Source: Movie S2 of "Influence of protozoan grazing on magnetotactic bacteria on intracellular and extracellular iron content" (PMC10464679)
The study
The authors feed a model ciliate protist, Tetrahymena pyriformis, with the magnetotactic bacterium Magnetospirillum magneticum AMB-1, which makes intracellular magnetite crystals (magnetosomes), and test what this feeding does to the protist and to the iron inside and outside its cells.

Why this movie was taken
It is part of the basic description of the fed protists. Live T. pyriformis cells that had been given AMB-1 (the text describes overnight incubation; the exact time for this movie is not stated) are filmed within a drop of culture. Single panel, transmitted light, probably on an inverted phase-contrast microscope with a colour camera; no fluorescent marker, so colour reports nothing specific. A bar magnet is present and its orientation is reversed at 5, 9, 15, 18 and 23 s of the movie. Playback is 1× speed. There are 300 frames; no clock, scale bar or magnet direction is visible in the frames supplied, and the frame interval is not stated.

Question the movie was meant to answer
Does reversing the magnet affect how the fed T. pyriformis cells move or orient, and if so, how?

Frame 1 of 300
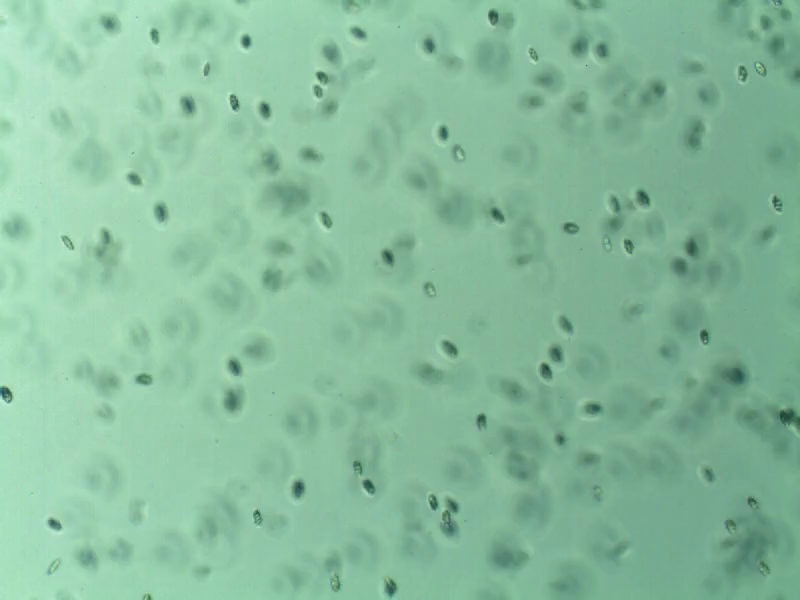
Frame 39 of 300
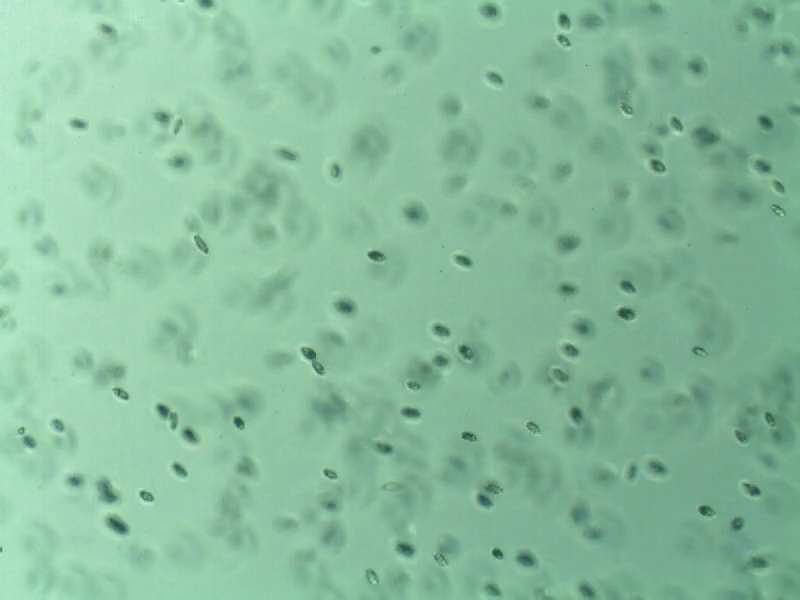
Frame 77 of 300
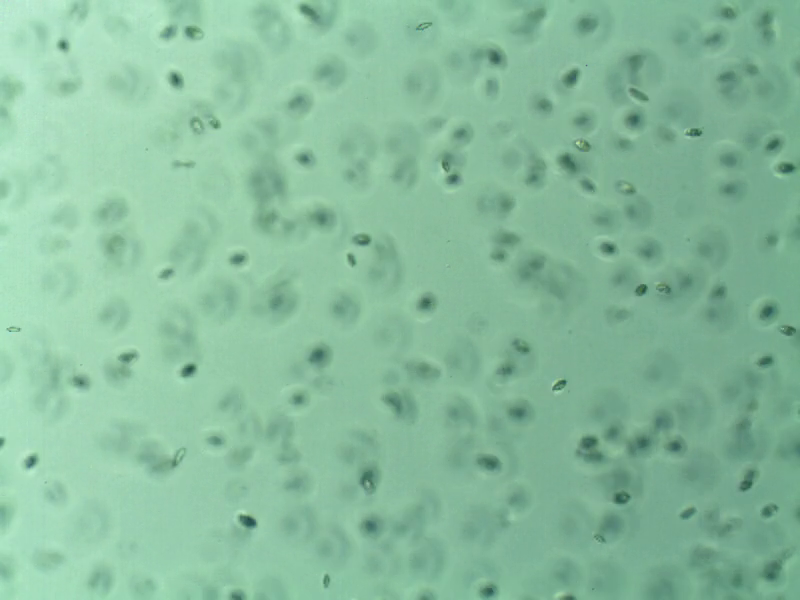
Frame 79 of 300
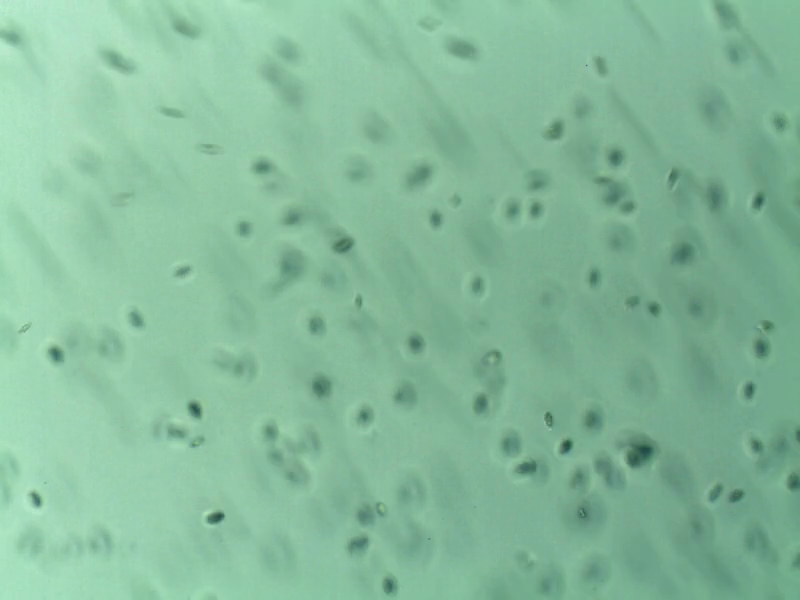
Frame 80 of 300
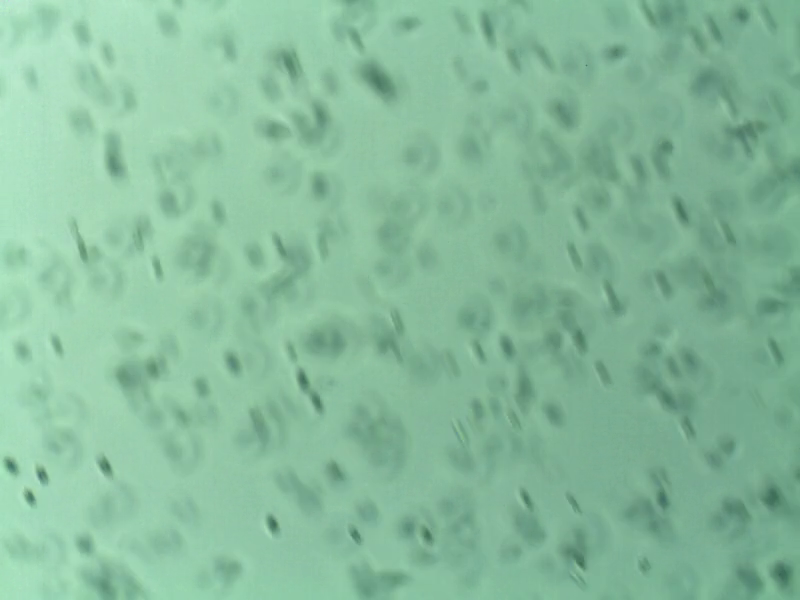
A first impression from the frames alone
One magnetic polarity prevails over the other, about 60% against about 25%, although vacuole packing has no obvious reason to choose front or rear. Seen: in every steady period about 60% of followed steps run one way and about a quarter the opposite way on the same axis; at the first reversal at least three opposed cells also made U-turns. Inference: those cells carry a moment of opposite sign relative to their front. Random packing should give equal numbers. Possible causes: prey enter the mouth with a preferred polarity because AMB-1 and grazer share a field; crystals set while the host swims along a field; or the two polarities were already sorted to opposite sides of the drop, so one dominates the view. Some opposed cells may simply be non-magnetic.

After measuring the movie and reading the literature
Unequal magnetic swimmers may depend on focus depth
Single-celled grazers that ate magnetic bacteria swim both ways along a magnet's field, and the sharp cells favour one way about 2 to 1, but the most blurred cells weakly favour the other way, so the imbalance may reflect where the microscope was focused rather than a built-in magnetic preference.

What is missing comes first: nobody can count both polarities through the whole depth of this drop from one movie, and no second reversal movie or unfed control exists. So the claim below covers cells in one field of view only.

The ciliate Tetrahymena becomes magnetic by eating magnetic bacteria. If swallowed crystals end up pointing forward or backward at random, a field should split the cells into two equal, opposed streams. The first reader saw unequal streams and asked whether one polarity prevails.

Among sharp cells the inequality is real. A displacement map without tracking shows two opposed lobes, the larger flipping at 5 of 5 reversals. Track shares exceed one half in 9 of 9 segments, mostly 0.61-0.73.

The smaller stream is magnetic too. It is tightly aligned, and in the two slow turns that could be resolved, both lobes sweep round about 180 degrees apart. Following individuals gave weak support: 8 of 13 flipped, against 1 of 76 in control windows. An earlier tracker kept only two cells through a turn, and neither flipped.

The step to a favoured polarity in the population is not established. With sharp cells masked, blurred motion favours the opposite direction in 9 of 9 segments and 6 of 6 magnet states. Averaged over states, this asymmetry is largest on the field axis and near zero at right angles. Synthetic 50:50 populations under the real masks do not create it. After refocus, strong-contrast tracks were 78% dominant and weak ones 44%. The best reading is that the polarities differ in depth, so one focal plane overstates one.

Several measurements went against this. Each segment's blurred signal is only about one to two standard deviations of the synthetic scatter. The strictest mask gave 2 of 9 intervals excluding zero. Contrast did not separate the polarities before refocus. Counting by blob size kept the same polarity dominant, 0.65-0.72, in moderately blurred cells. Blurred triplets were clear in 3 of 9 segments. I therefore give depth sampling about 55% and a true bias about 25%. Why layers would persist through reversals is untested, as is any role for feeding or vacuole packing.

The paper says there was no apparent difference between north- and south-seeking numbers and infers random acquisition, without a count or plot in any of its three figures or supplement text. What remains new is modest: its own movie is not equal in focus, and the ratio may depend on depth.

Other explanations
1) True population bias in how polarity is set relative to the cell front (about 25%). For: sharp and moderately blurred cells keep the ratio through five reversals. Against: the most blurred motion favours the other direction in 6 of 6 magnet states; authors saw no difference by eye.
2) Lateral sorting along the field axis (about 15%, possibly with depth sorting). For: 0.82-0.85 in frames 1-15 against about 0.6-0.76 in later reliable segments; S1 shows accumulation at the edge by the magnet. Against: no consistent up-left to down-right gradient, and similar share whichever way that group swims. The rest of the drop is out of view.
3) Minority cells are non-magnetic (under 5%). Against: tight antipodal lobe that rotates with the other; the paper plots about 100% magnetic cells at the first time point. Limit: few individuals followed through turns, 5 of 13 did not flip.
4) Tracking, drift or splice artefact (under 2%). Against: similar ratio without tracking, similar speeds in both streams, no duplicate frames.

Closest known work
PMC10464679 (source; passages and all three figures opened): same movie, both polarities, 180-degree turns on reversal, numbers judged equal. What is left as new: a count showing in-focus inequality, and weak evidence that it changes with depth.
PMC13103400 (passages opened): a ciliate with magnetic endosymbionts, north-seeking and responsive to field reversal, contrasted with grazers; differs because magnetism is symbiotic.
PMC13154873 (abstract only, not opened): swimming polarity in magnetotactic bacteria.
Monteil et al. 2018 on Uronema marinum, cited by the source for a similar response, was not found in the open search and not read. I found no paper on depth sorting of grazer polarity in ten or fewer searches; that is not proof of absence.

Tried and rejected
- All-detection displacement map: swamped by stationary and weak blobs.
- Constant-velocity tracking across reversals: almost no survivors, and the two that crossed reversal 1 did not flip (the same two appear in both windows tried). Turn-tolerant tracker used only as weak support.
- Blurred-blob pairing: too noisy for a ratio; segment 1a went the other way.
- Blurred triplets: pooled dominant share 0.35, but 6a 0.58 and 6b 0.51.
- Count by blob size: no reversal before refocus. After refocus some larger classes favour the opposite polarity (0.24, 0.43, 0.21), on small counts.
- Unmasked correlation: segment 6a is negative at both scales, against the tracks.
- A check gave no output; first synthetic control had an unstable normalisation, redone in a check.
- Off-axis null added on review.

